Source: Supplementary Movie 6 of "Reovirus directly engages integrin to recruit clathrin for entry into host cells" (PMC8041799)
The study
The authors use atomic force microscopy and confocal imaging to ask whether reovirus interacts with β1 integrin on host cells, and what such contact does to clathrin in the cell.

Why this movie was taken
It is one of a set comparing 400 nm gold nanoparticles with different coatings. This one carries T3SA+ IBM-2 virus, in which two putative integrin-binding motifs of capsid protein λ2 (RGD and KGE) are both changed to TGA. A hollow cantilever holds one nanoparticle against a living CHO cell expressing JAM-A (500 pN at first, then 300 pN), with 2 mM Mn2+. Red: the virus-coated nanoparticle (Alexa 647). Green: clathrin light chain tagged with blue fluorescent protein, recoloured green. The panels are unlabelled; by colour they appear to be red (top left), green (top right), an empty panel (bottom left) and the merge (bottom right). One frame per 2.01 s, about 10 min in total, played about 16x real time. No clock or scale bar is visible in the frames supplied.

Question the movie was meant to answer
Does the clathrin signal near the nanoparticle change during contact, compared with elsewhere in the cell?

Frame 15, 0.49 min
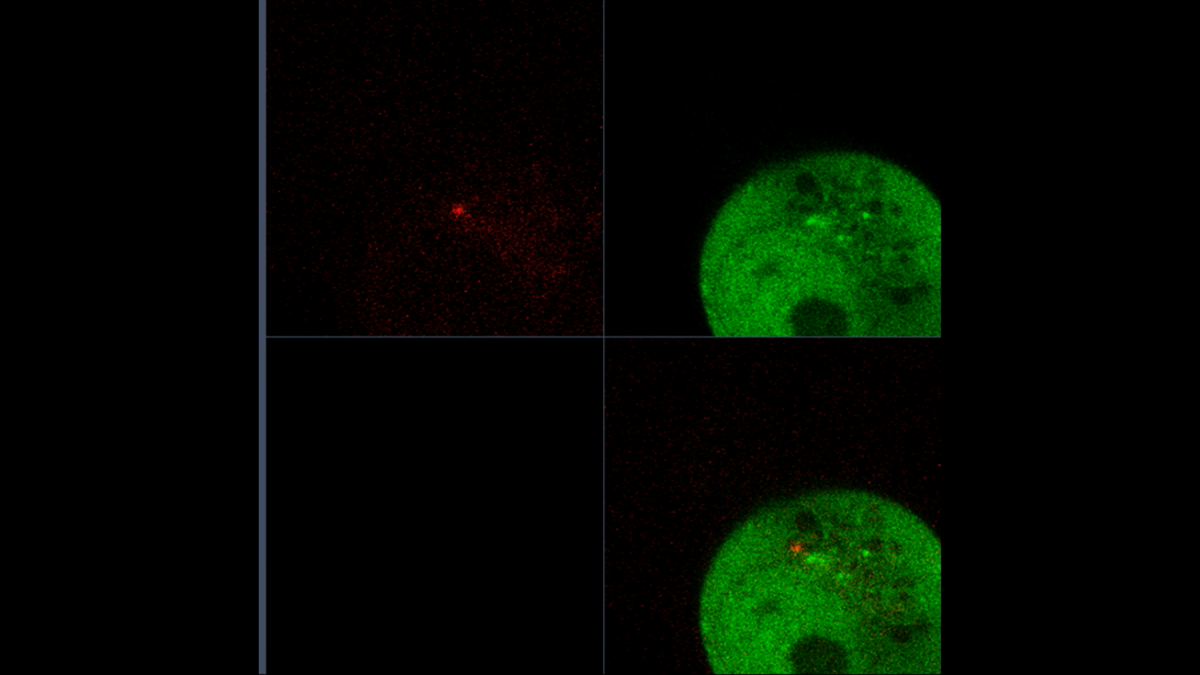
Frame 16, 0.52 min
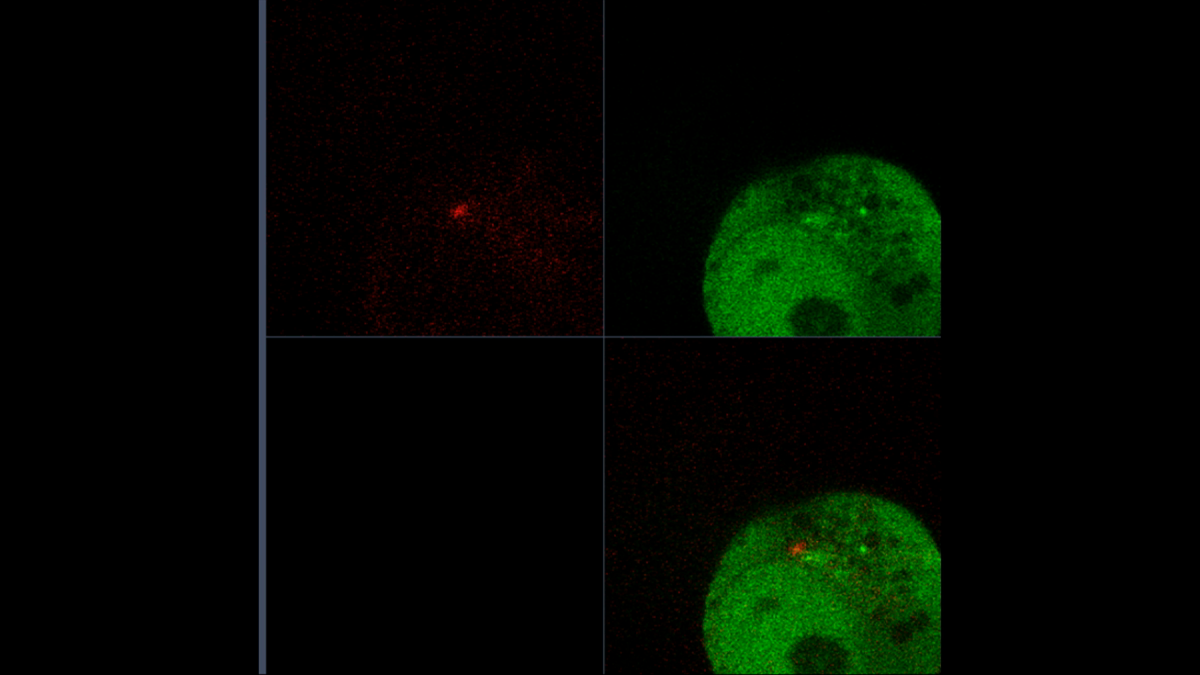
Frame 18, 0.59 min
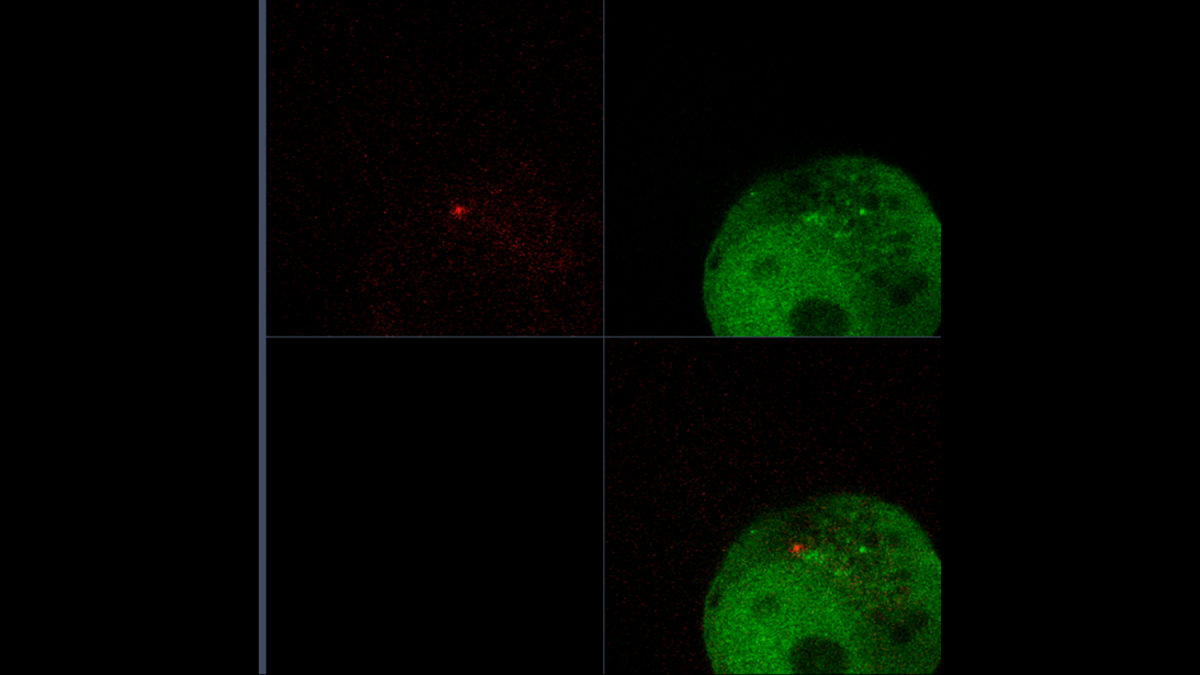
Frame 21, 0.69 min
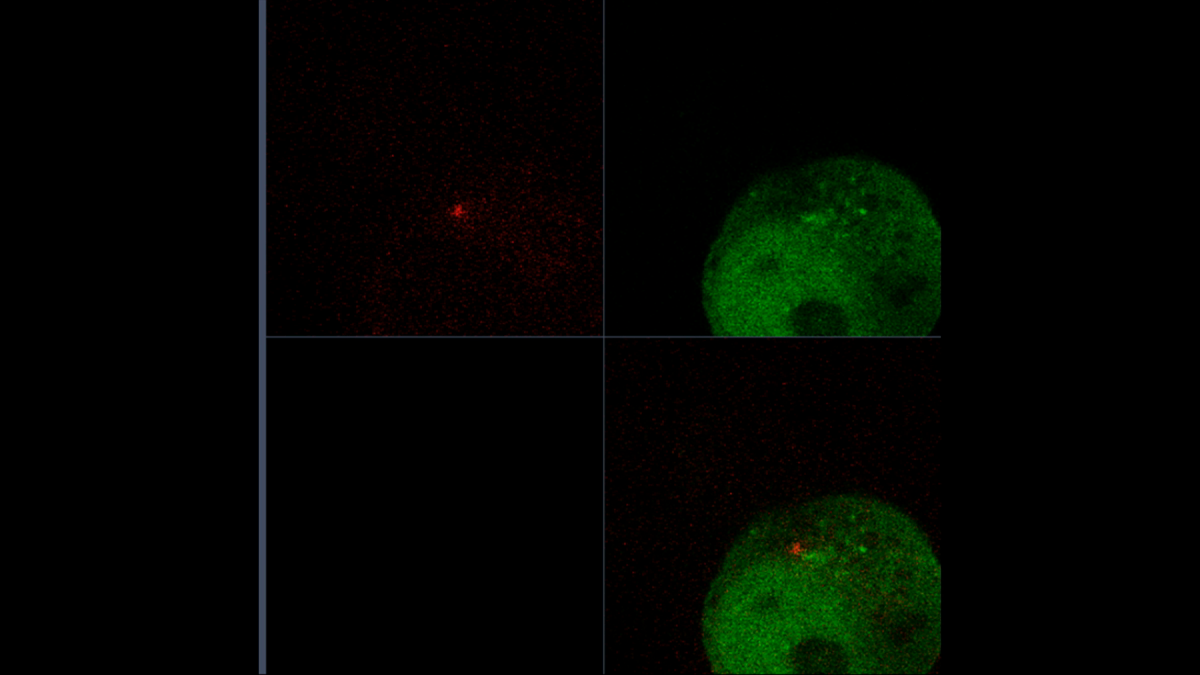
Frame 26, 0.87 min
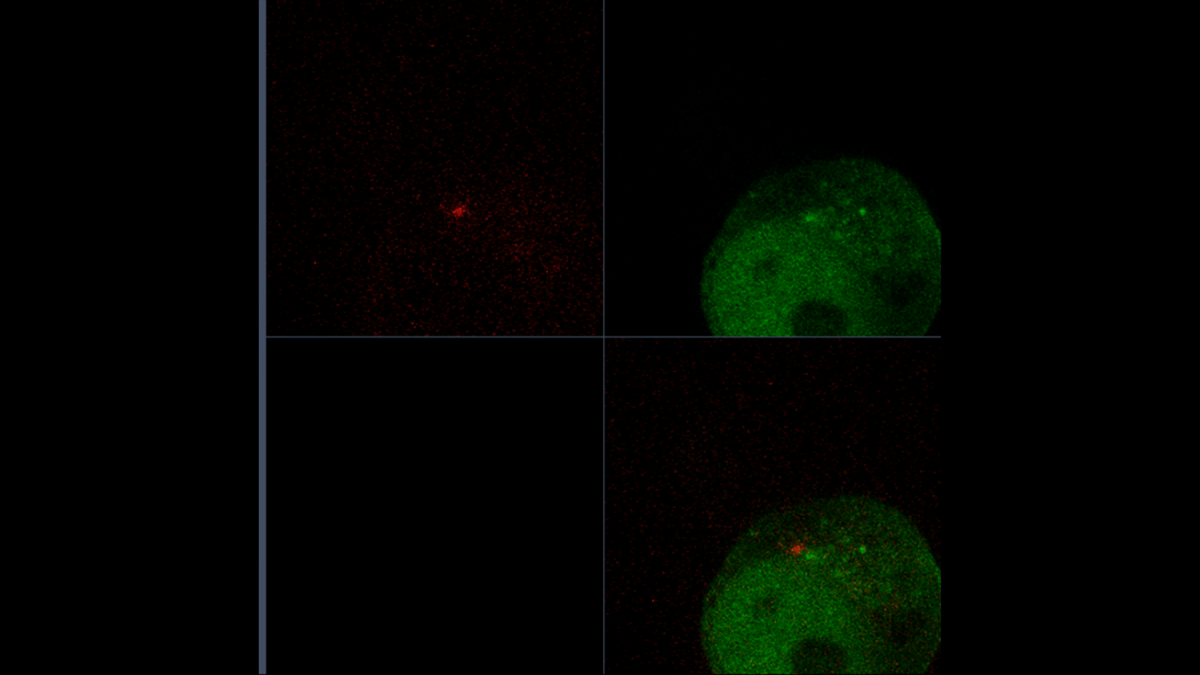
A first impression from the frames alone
The cell ruptures abruptly and loses soluble light chain, so this mutant-virus control becomes a wounded cell. Seen: between frames 15 and 16, faint light-chain signal appears in medium that had been dark, and the flank drops faster than the nucleus. By about 0.7 min the cytoplasm is strongly depleted across the cell while the nucleus stays bright. Bleaching cannot place signal in the medium, so loss of membrane integrity is the best reading. The background does not mention it. It falls about half a minute in, before a slow clathrin response could be judged, so the absence of recruitment cannot be assigned cleanly to the λ2 changes. The cause (pressing force, burst bleb or violet-light damage) is a guess.

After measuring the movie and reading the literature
Control cell bursts and leaks during virus contact
In one control recording (1 cell, 1 event), the slowly swelling cell suddenly shrinks at 31 seconds and fluorescent clathrin light chain appears in the fluid beside it, so most of this "no recruitment" movie very probably shows a wounded cell.

What could not be tested comes first: there is no impermeant dye, force record, raw file or second IBM-2 recording. The count is one event in one cell.

For half a minute the rounded cell slowly expands: its left edge moves out 9 pixels and its area grows about 4.5%. Between frames 15 and 16, about 31 s, three things happen in one 2 s step. The edge draws back and area falls about 4%. Fluorescence appears in medium that had been black, from about 0.015 to 1.4, brightest beside the left rim and fading with distance. The cytoplasm at that rim dims relative to the nucleus, and the loss then spreads across the cell. The plume fades with an e-fold time near 5 s. Medium above the cell, the empty panel and the red channel stay nearly flat, which excludes a lamp or offset change.

The diffuse pool leaves. Flank relative to nucleus falls from 0.90 to 0.35 by frame 26 and right cytoplasm from 0.90 to 0.58, while the bright perinuclear patch stays close to its earlier ratio. Not everything agrees: one small ROI near the edge, probably overlapping the nucleus, did not fall, and a broad mask falls only from 0.67 to about 0.50 and later recovers to 0.61. A breached membrane releasing soluble light chain remains the best reading, about 0.9.

The cause is untested. The nanoparticle does not shift sideways and lies about 4 um from the rim where loss begins, which disfavours but does not exclude puncture there. None of four testable other movies shows a plume; Movie 1 was judged by eye and area only and Movie 2 was not opened.

The source paper shows this movie as representative of no recruitment. Its supplementary figure jumps from 14 s to 135 s, across the event. Its readout divides signal at the particle by signal in a distant circle; after leakage that ratio depends on where the circle lies. The published IBM-2 trace drops in its first minute, but it starts falling before the rupture, is not tied to this cell, and I could not reproduce it.

So this one recording cannot separate a missing integrin motif from a wounded cell. The paper states N = 10 for the quantification, so its pooled conclusion is not refuted. Accidental rupture is an ordinary hazard (inference; no comparison paper was opened). The value is a quality warning.

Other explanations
1) Photobleaching alone: 0.01. Cannot light up dark medium or contract the edge in one frame; does explain most of the nuclear decline.
2) Focus or height jump: 0.06. Could shift the outline and flank, and z is unseen; but internal features stay in register, sharpness has no step, and it does not naturally give a decaying one-sided plume.
3) Gain, offset, splice or lamp artefact: 0.01. Red medium, empty panel and upper medium stay nearly flat.
4) Plume from the faint neighbouring object at upper left: 0.02. That halo persists afterwards, and the main cell is what shrinks and dims.
Within the 0.9 for a breach: burst of an out-of-plane bleb or swollen rim about 0.4 of it (swelling favours it, no discrete bleb seen); direct puncture at the nanoparticle about 0.15 (loss begins about 4 um away and the particle does not shift, but z is unseen); light damage, cantilever-edge pressing or prior poor health the rest. None was tested.

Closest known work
Only the source paper PMC8041799 was opened (passages and figures): same movie, event not described. No other paper was opened, so what follows are leads from search abstracts, not tests. PMC8032717: AFM nanoneedles penetrating living cells, damage as a concern; same kind of insult, deliberate, no clathrin readout. PMC9029135: pores made by an AFM probe and their resealing; deliberate. PMC6294780: events before plasma membrane rupture in pyroptosis; similar end event, other trigger. PMC8718804: blue-light phototoxicity misleading live imaging; motility, no rupture. The search results showed no accidental lysis in a FluidFM virus-contact assay, which is weak evidence of absence. What is left as new is only the undescribed wounding of this representative control cell, not a new biological process.

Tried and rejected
Global offset or lamp change. Bleaching only. Nanoparticle sideways displacement at rupture (no step). Pre-rupture flank decline as early leak (partly clipping). Edge detector value x=606 from frame 24 is a panel-border artefact, discarded. Red ROI in a check was misplaced and redone in a check. First part of a check failed for memory and was rerun as a check. Reproducing the published IBM-2 trace failed: with a far reference the 8 px ROI ratio went 0.72 to 0.66 then up to 1.26, with a broad cytoplasm reference 0.81 to 0.72 then about 1.0. Taken at face value that late rise goes against simple 'no recruitment'; values are near the display floor, so I do not read it as recruitment.

